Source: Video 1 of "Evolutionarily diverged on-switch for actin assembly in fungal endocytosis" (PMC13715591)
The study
The authors compare WDS family proteins (Ldb17 in the budding yeast Saccharomyces cerevisiae, Dip1 in the fission yeast Schizosaccharomyces pombe and its ortholog in Ustilago maydis) in living cells, in relation to clathrin-mediated endocytosis and actin.

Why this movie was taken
It is part of the basic description of these proteins. The WDS protein is tagged with mNeonGreen (cyan) and fimbrin (Sac6 or Fim1), which marks actin filaments at endocytic sites, with mCherry (magenta), both at their own genes. WDS proteins are scarce, so cell autofluorescence also shows in cyan. Top row: untreated S. cerevisiae, S. pombe, U. maydis. Middle row: S. cerevisiae; bottom row: S. pombe; each with DMSO (control), latrunculin A (LatA, sequesters actin monomers and depolymerizes filaments) or CK-666 (Arp2/3 complex inhibitor), drugs at 0.2 mM, imaged within 30 min after a 15 min incubation. Widefield epifluorescence at the cell midplane, 2.2 s between frames, 0 to 63.8 s; the clock applies to all panels. Scale bars 2 µm.

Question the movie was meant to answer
Where are the WDS protein and fimbrin in each species, how do their signals behave over time, and does either drug change this?

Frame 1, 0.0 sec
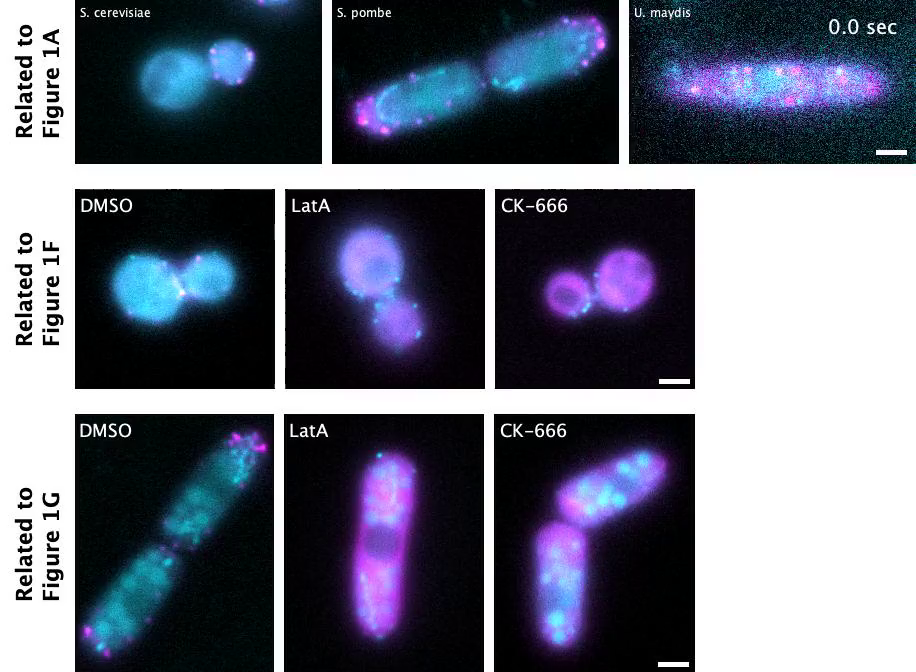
These yeasts internalise plasma membrane at clathrin-coated sites, where Arp2/3 complex builds a branched actin network that bends the membrane inward against turgor. Fimbrin crosslinks those filaments, so its spots report assembled actin. In earlier biochemical work, Dip1 activated Arp2/3 without a pre-existing filament, producing the first filaments from which branches grow. The experiment asks whether WDS proteins need actin to reach and leave these sites: LatA removes filaments, while CK-666 blocks their branched nucleation.

In untreated cells, actin patches sit where each cell is probably growing: around the S. cerevisiae bud and at the outer poles of the S. pombe pair. U. maydis has patches scattered along its length. The DMSO budding yeast concentrates fimbrin at the mother-bud neck, probably for division.

Both drugs have already taken effect. Fimbrin fills the cytoplasm and has largely lost its cortical patches, as expected without a network to bind. Ldb17 nevertheless remains in discrete cortical spots near the neck, and around the bud in LatA, so its recruitment apparently does not require assembled actin. Under LatA, S. pombe keeps a few Dip1-like spots at its tips; the large internal bodies, especially prominent with CK-666, are probably autofluorescent organelles. One frame cannot show whether any of these spots turn over.

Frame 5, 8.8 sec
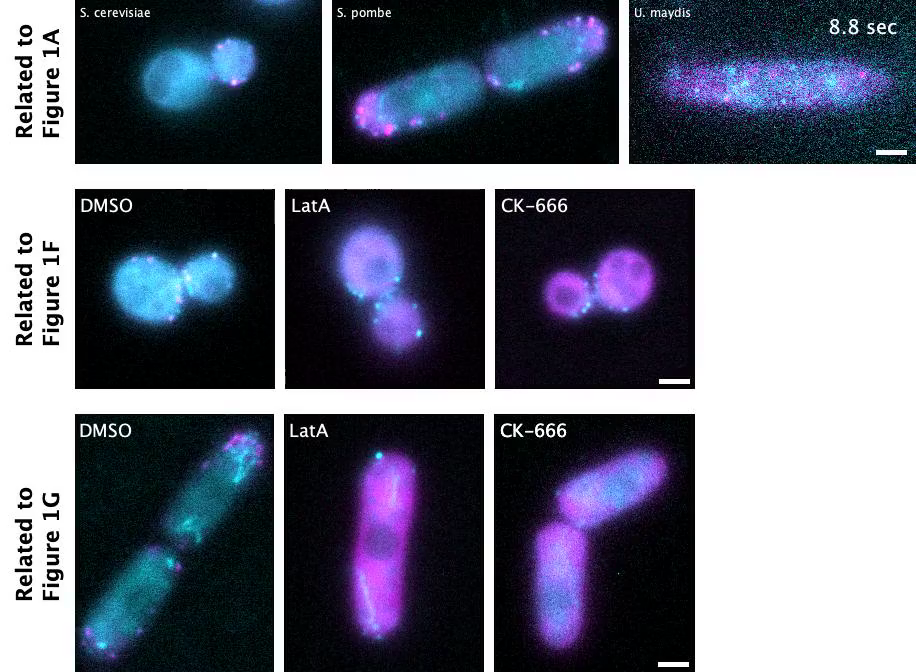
In the cells with working actin, endocytic sites are turning over within seconds. Fimbrin spots change position and brightness around the untreated S. cerevisiae bud and at the S. pombe tips; the total loss of S. pombe fimbrin at 2.2 s is a one-frame channel dropout, since the patches are back by 4.4 s. In DMSO budding yeast, the bright neck patch gives way to smaller spots, so it was probably a cluster of endocytic patches rather than a stable division structure. One isolated site on the mother cortex shows an order: Ldb17 is there at 4.4-6.6 s with almost no fimbrin, and fimbrin joins at 8.8 s. That fits a protein recruited before the network it helps to start; in other work Dip1 reaches fission yeast sites 2-4 s before actin (PMC9168731).

By contrast, most Ldb17 spots under LatA and CK-666 hold their places, with fimbrin still diffuse. Without branched actin, sites probably stall and Ldb17 stays, suggesting its departure depends on actin, though 9 s is short.

Under LatA, a Dip1 spot persists at an S. pombe tip. The large internal bodies fade within about 4 s, especially with CK-666, supporting bleaching autofluorescence. Straight internal strands remain in the LatA cell and are probably mitochondria; the CK-666 cells keep only a diffuse signal, without clear Dip1 spots.

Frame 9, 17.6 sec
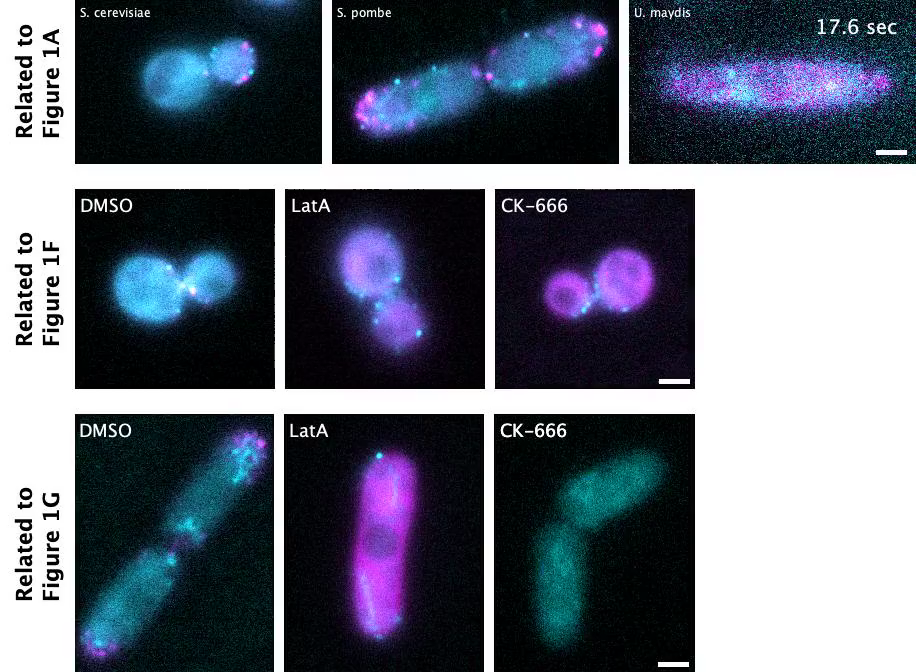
Actin-competent cells keep replacing their endocytic sites, while sites without branched actin hardly change. In DMSO budding yeast, the mother-cortex site that carried Ldb17 first reaches full fimbrin at 11-13 s and is gone by 15.4 s, so one site has loaded Ldb17, built its network and dismantled it in about 10 s. Fimbrin meanwhile concentrates again at the neck, consistent with repeated short-lived patches in one active zone. On the untreated S. cerevisiae bud, fimbrin goes from one dominant spot to several. Untreated S. pombe reshuffles its tip patches and gains one near the junction between the cells; small spots in the Dip1 channel appear along the sides, some with little fimbrin. These could be early sites or autofluorescence.

Under LatA, the same Ldb17 spot on the bud and the same Dip1 spot at the S. pombe tip stay in place, already longer than that whole control cycle. Ldb17 near the neck likewise persists under CK-666. This strengthens the idea that Ldb17, and probably Dip1, needs actin assembly to leave. A second Dip1 spot emerges at the other end of the LatA cell from about 13 s, first blurred and then sharper: either Dip1 is arriving without filaments or a site is coming into focus.

In CK-666-treated S. pombe, the fimbrin signal vanishes in a single frame, almost certainly a channel dropout rather than protein loss.

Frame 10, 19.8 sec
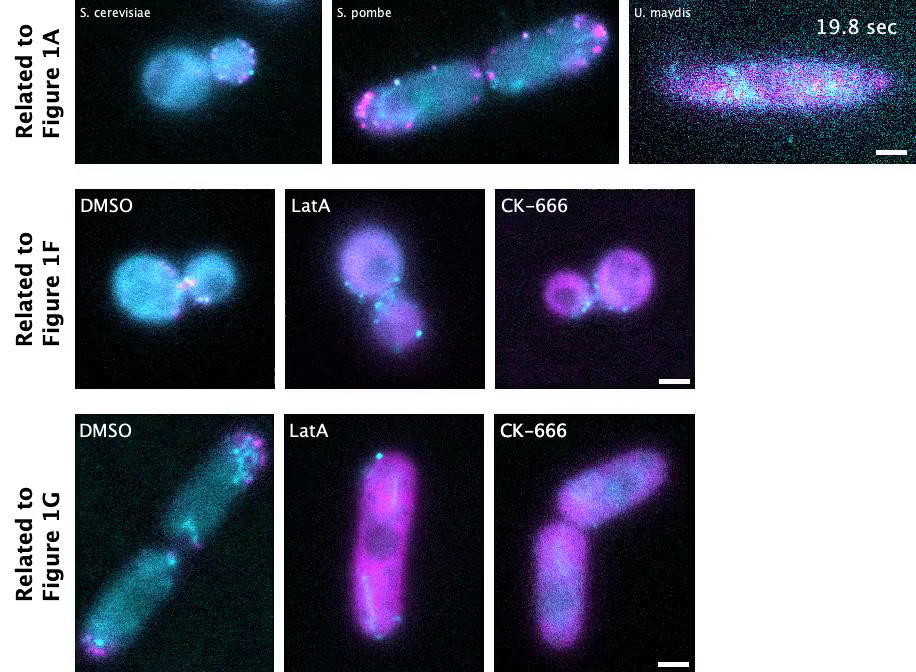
Fimbrin is back throughout the cytoplasm of the CK-666-treated S. pombe within one frame, far too fast for new synthesis, so its absence was indeed a channel dropout. It still forms no clear cortical patches, consistent with Arp2/3 inhibition leaving it little branched actin to crosslink.

In untreated S. pombe, flank spots that were mostly Dip1 now carry about twice as much fimbrin at unchanged positions, while their Dip1 hardly changes. This favours early endocytic sites over autofluorescence for those spots, with Dip1 arriving before the network grows, as expected for a protein that starts Arp2/3 assembly. One frame step is thin evidence, though. At the junction, one fimbrin patch stays bright while another grows on the partner cell.

Budding yeast also keep exchanging patches: the brightest fimbrin spots on the untreated bud dim, and with DMSO two small patches appear on the daughter near the neck, carrying Ldb17 and fimbrin together. Most cortical Ldb17 spots in LatA and CK-666, and the LatA Dip1 tip spot, do not visibly change, so they remain stalled; one weaker Ldb17 spot on the LatA bud has faded.

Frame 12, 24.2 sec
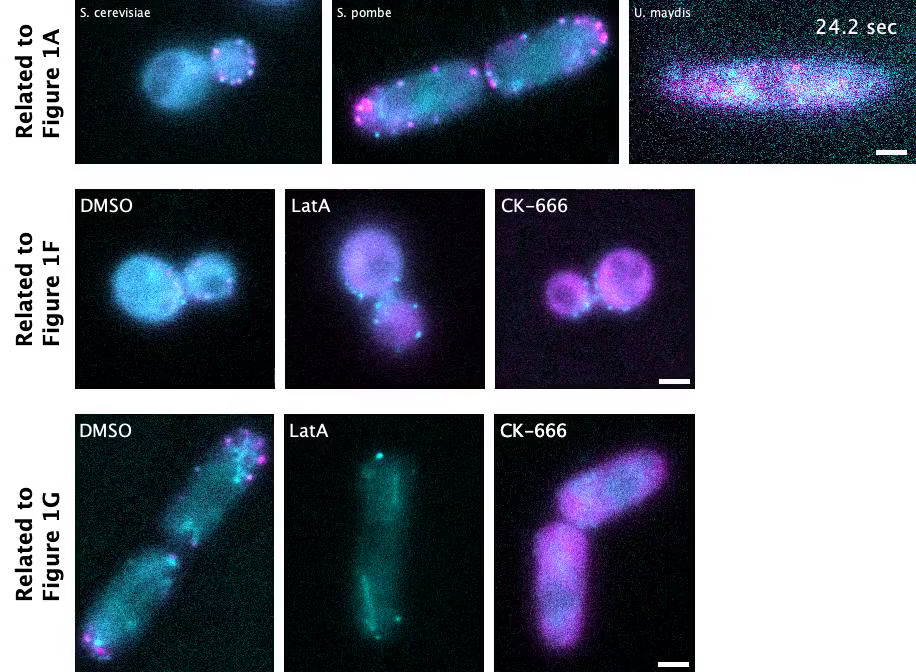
Two control cells now suggest the order of events at an endocytic site. In DMSO-treated budding yeast, patches on the daughter beside the neck carry Ldb17 with fimbrin, become mostly fimbrin about 2 s later, then fade almost completely as the neck cluster also dims. Ldb17 thus seems to leave before the actin network comes apart, probably as branched actin grows, though patches moving out of focus could contribute. In untreated S. pombe, the mixed flank spots shift toward fimbrin, strengthening the case that Dip1 precedes network growth, and a new Dip1-rich spot lies near one pole. In earlier work Dip1 starts to leave 2-4 s before actin peaks (PMC9168731), which fits both cells.

Under LatA, the outermost Ldb17 spot on the bud stays put. A weaker one nearer the neck, which had faded, is bright again in the same place. Because it was there from the start, its return is better explained by focus than by new recruitment.

The sudden loss of fimbrin in LatA-treated S. pombe is almost certainly another channel dropout. Dip1 spots at both ends and the internal strands remain, so none of them is bleed-through from fimbrin.

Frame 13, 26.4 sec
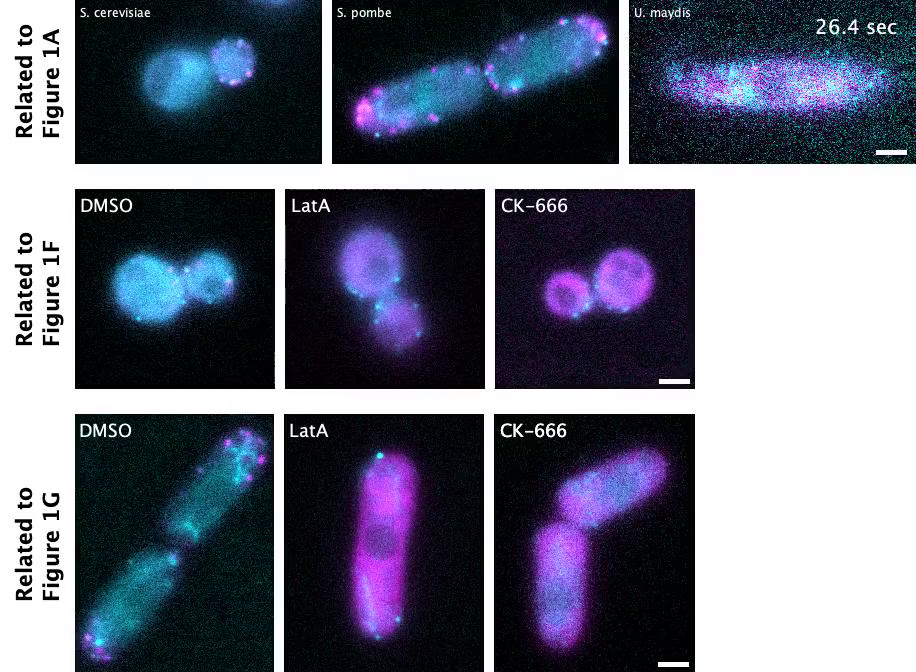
Fimbrin in LatA-treated S. pombe is again spread through the cytoplasm, confirming that its one-frame absence was a channel dropout. It fills the cell around a darker central disc, probably the nucleus, which a protein this large would not enter freely, and forms no cortical patches, as expected without filaments to crosslink. The Dip1 tip spot has not moved, so it sits at a stable site that carries no detectable fimbrin.

Under LatA, the Ldb17 spot farthest from the neck on the budding yeast bud dims sharply but keeps its position. Other spots on that bud weaken too, so a small focus shift is more likely than actin-independent release. Under CK-666, the main Ldb17 spots beside the neck persist.

Control sites keep cycling. In DMSO budding yeast, a mostly Ldb17 spot appears on the outer mother cortex, a candidate early site to watch for fimbrin arrival, and patches brighten again at the neck. In untreated S. pombe, fimbrin patches strengthen along one flank.

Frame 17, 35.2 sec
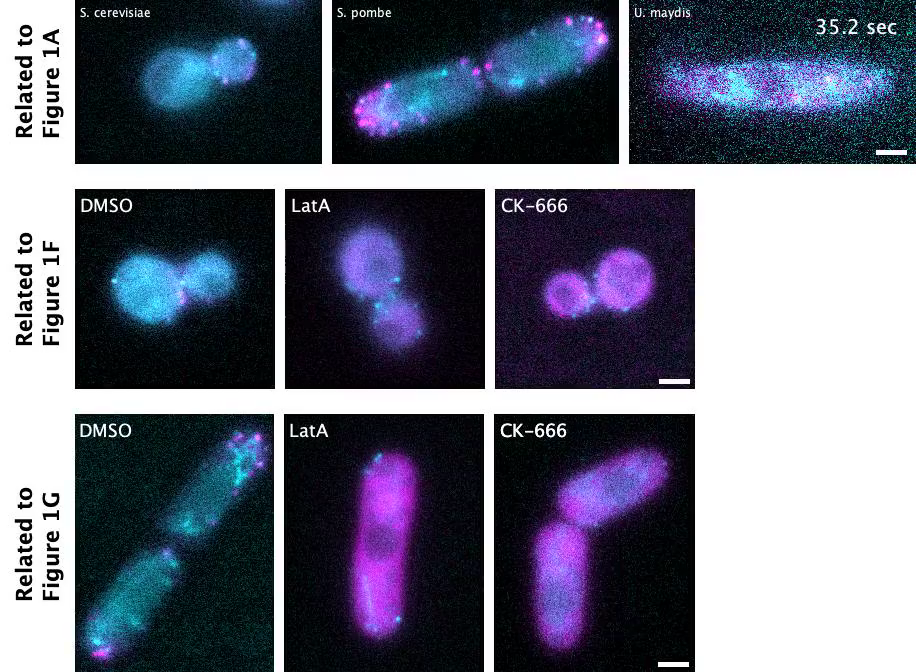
In both control yeasts, sites that start with WDS protein go on to gain actin. In DMSO budding yeast, the mainly Ldb17 spot on the mother cortex picks up fimbrin in place at 28.6-33.0 s, and both are gone by 35.2 s. Ldb17 was therefore there about 2 s before fimbrin became clear, as expected if it helps start the network. Another site appears elsewhere on the mother cortex at 35.2 s with Ldb17 and fimbrin together, so any lead there is shorter than one frame.

In untreated S. pombe, the fimbrin channel drops out for one frame at 28.6 s, exposing Dip1 alone: discrete spots sit on the flanks, near the cell junction and at one pole, but few stand out at the other, fimbrin-rich pole, where many patches have probably already lost Dip1. At one flank position, a Dip1 spot appears mixed with fimbrin at 30.8 s, is mostly fimbrin at 33.0 s and is weaker by 35.2 s, fitting early initiation, network growth, then disassembly. However, fimbrin was already nearby at 26.4 s, so these may be successive neighbouring patches.

Under LatA and CK-666, most Ldb17 spots near the neck persist. The LatA Dip1 tip spot dims while neighbours emerge, so stalling may not be absolute, although bleaching or focus could contribute.

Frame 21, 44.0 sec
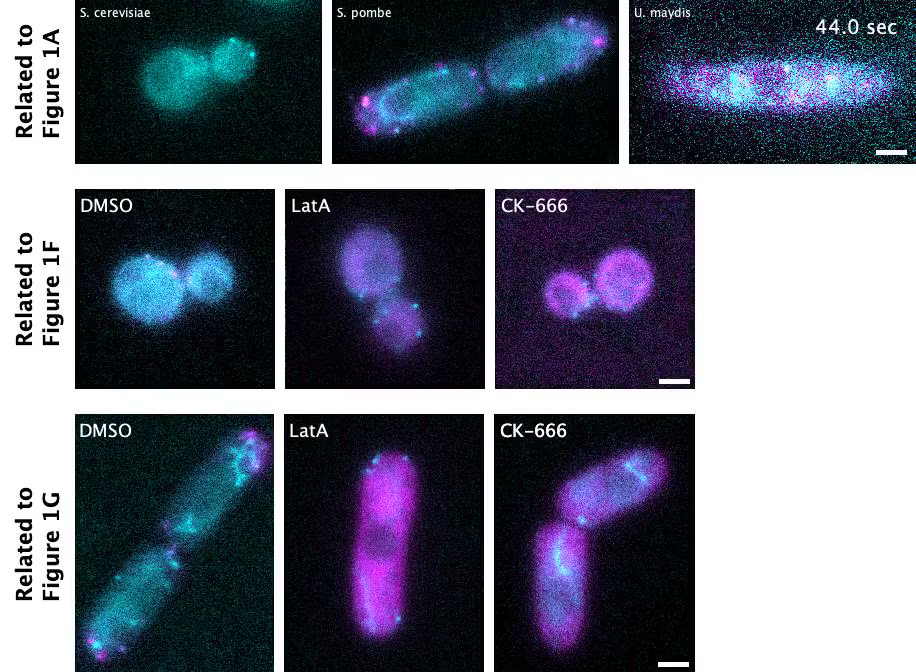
Untreated S. cerevisiae now shows Ldb17 on its own: a one-frame fimbrin dropout at 44.0 s leaves discrete spots on the bud's outer cortex, so they are not bleed-through from fimbrin. The brightest of these was mostly Ldb17 until 37.4 s and carried clear fimbrin by 39.6-41.8 s, again Ldb17 first. In DMSO, the mother site that appeared at 35.2 s carries both proteins; its fimbrin fades at 39.6 s and Ldb17 is gone a frame later, so Ldb17 does not always leave first. The mixed neck patch brightens by 37.4 s, then fades as fimbrin-bearing patches line the mother's cortex beside the neck by 44.0 s.

Fimbrin in untreated S. pombe drops by about a third in one frame at 44.0 s, in cytoplasm and patches alike, so this is probably an imaging step, not actin loss.

Under LatA, two Ldb17 spots on the budding yeast bud brighten, dim and brighten again together and in place. Focus changes, rather than repeated release and recruitment, probably explain this. S. pombe retains Dip1 tip spots at both ends without matching fimbrin patches.

With CK-666, bright internal strands appear at 39.6-44.0 s in both S. pombe cells, where the signal had been diffuse since about 4 s. Mitochondria coming into focus, or rising autofluorescence under light or drug stress, could explain this. A spot near the cell junction brightens in the same frames, so it may be part of the same autofluorescence rather than Dip1.

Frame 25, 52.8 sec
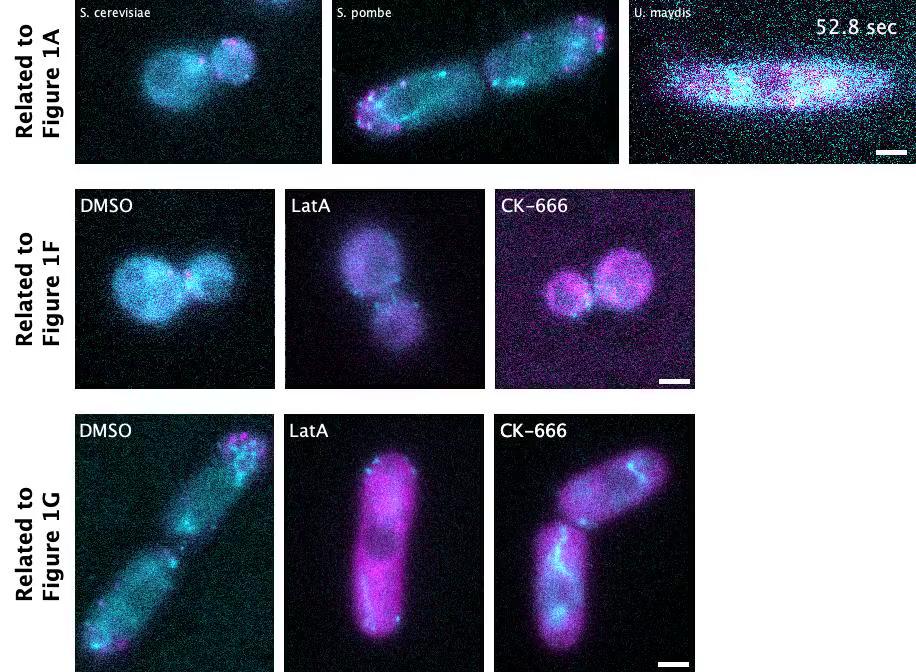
Untreated S. cerevisiae supports Ldb17 preceding the actin peak. On one stretch of the bud cortex, Ldb17 was strong through 44.0 s with moderate fimbrin already beside it before the dropout. When the channel returns at 46.2 s, fimbrin is at its brightest there while Ldb17 has halved, and by 50.6 s fimbrin has more than halved too. Ldb17 therefore falls as the network reaches full size. A neighbouring site keeps both proteins longer, and by 52.8 s other patches lie on the bud's outer cortex and near the neck.

In untreated S. pombe, large fimbrin patches at one pole give way to several smaller ones, consistent with sites out of phase. In DMSO budding yeast, the mother patches fade while a fimbrin patch forms at the neck and persists, with Ldb17 beside it.

Under LatA, the outermost Ldb17 spot on the bud largely disappears by 48.4 s and has not returned, while spots nearer the neck remain faintly visible. Focus or bleaching could explain this, but slow actin-independent loss is now possible. Dip1 tip spots persist in LatA-treated S. pombe. Under CK-666, Ldb17 stays near the budding yeast neck.

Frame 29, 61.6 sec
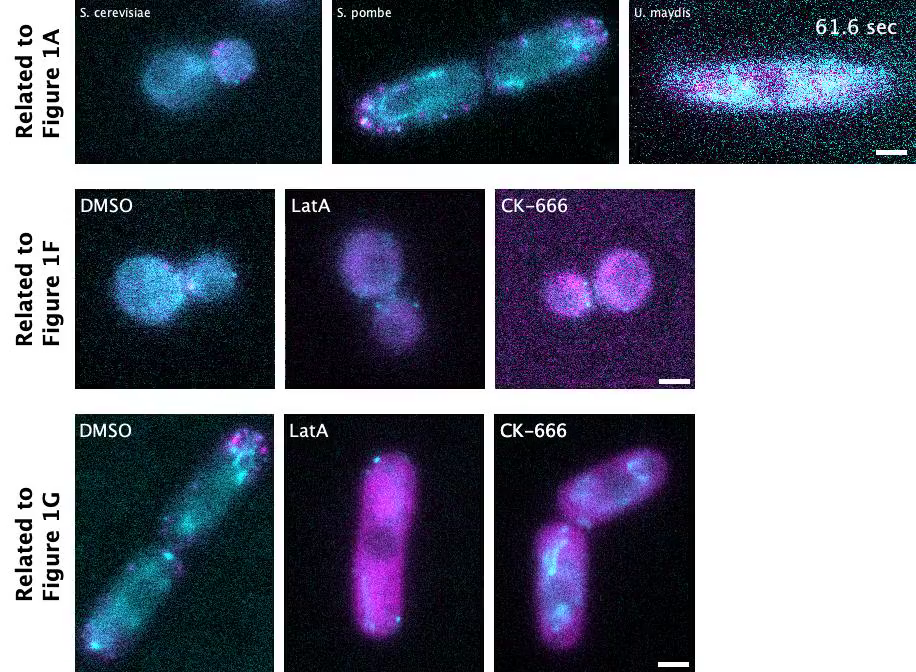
Endocytic sites keep starting and finishing where actin can assemble. In untreated S. pombe, a site at one pole has its brightest Dip1 at 57.2 s and its brightest fimbrin a frame later, again with Dip1 slightly ahead. A second patch near that pole carries both at 55.0 s and loses both over the next 4 s, Dip1 somewhat faster. New small patches line the opposite flank. In DMSO, an Ldb17 spot with only weak fimbrin appears on the budding yeast daughter's outer cortex, probably an early site. The bright Dip1-channel body beside the DMSO S. pombe cell junction has been there all along with almost no fimbrin, so it is probably an organelle rather than a cycling site.

Under LatA, two Ldb17 spots on the bud near the neck sharpen again in place, and the outermost one reappears faintly at 59.4 s, which favours focus changes over turnover. Dip1 is less uniform: one bright spot lies at each S. pombe end, but neither sits exactly where that end's first spot was, and several neighbours fade. Some Dip1 may therefore come and go slowly without actin, though bleaching or focus could contribute. Under CK-666, Ldb17 remains beside the neck, but a spot slightly farther out fades after 55.0 s.

U. maydis is too noisy to follow individual sites.

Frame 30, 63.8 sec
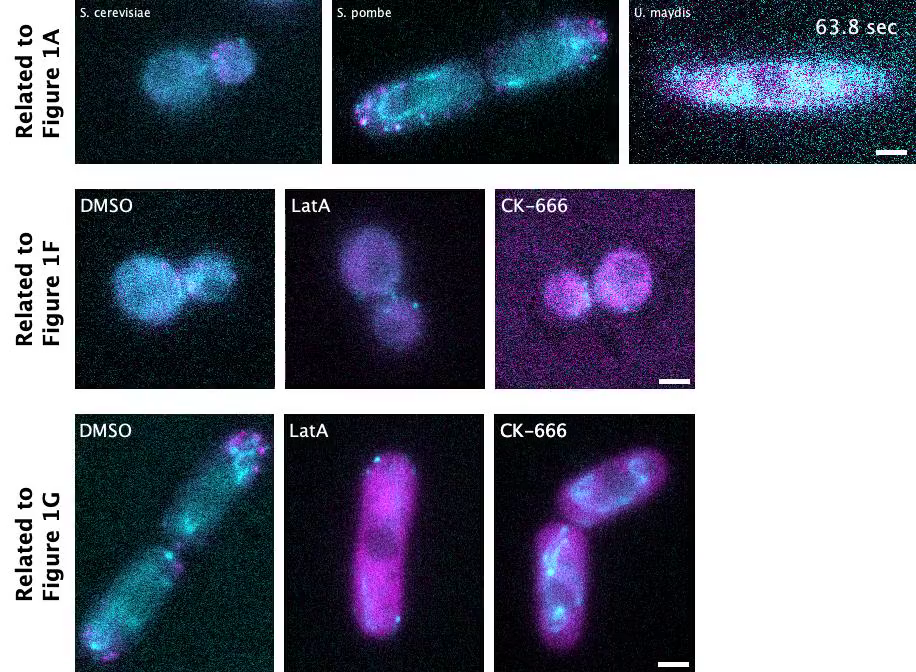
At the last time point, endocytic sites are still cycling where Arp2/3 can work. In untreated S. pombe, a flank spot near one pole that already held Dip1 and some fimbrin gains more of both, a neighbour becomes mainly Dip1 and is probably an earlier site, and patches farther along that flank fade. Neighbouring sites are thus out of phase.

In DMSO budding yeast, the Ldb17 spot on the daughter's outer cortex loses half its Ldb17 while its weak fimbrin holds or rises slightly, so this site too moves from Ldb17-rich to fimbrin-rich. The neck patch fades.

Under LatA, one Ldb17 spot on the bud near the neck and a Dip1 spot at each S. pombe end remain, though another Ldb17 spot dims. Under CK-666, Ldb17 remains beside the neck but is less sharply resolved.

Across the minute, WDS proteins therefore appear able to occupy cortical sites without fimbrin patches, while actin assembly probably speeds their departure. Dip1 behaviour under CK-666 stays unresolved behind the internal strands, which are probably autofluorescent mitochondria.

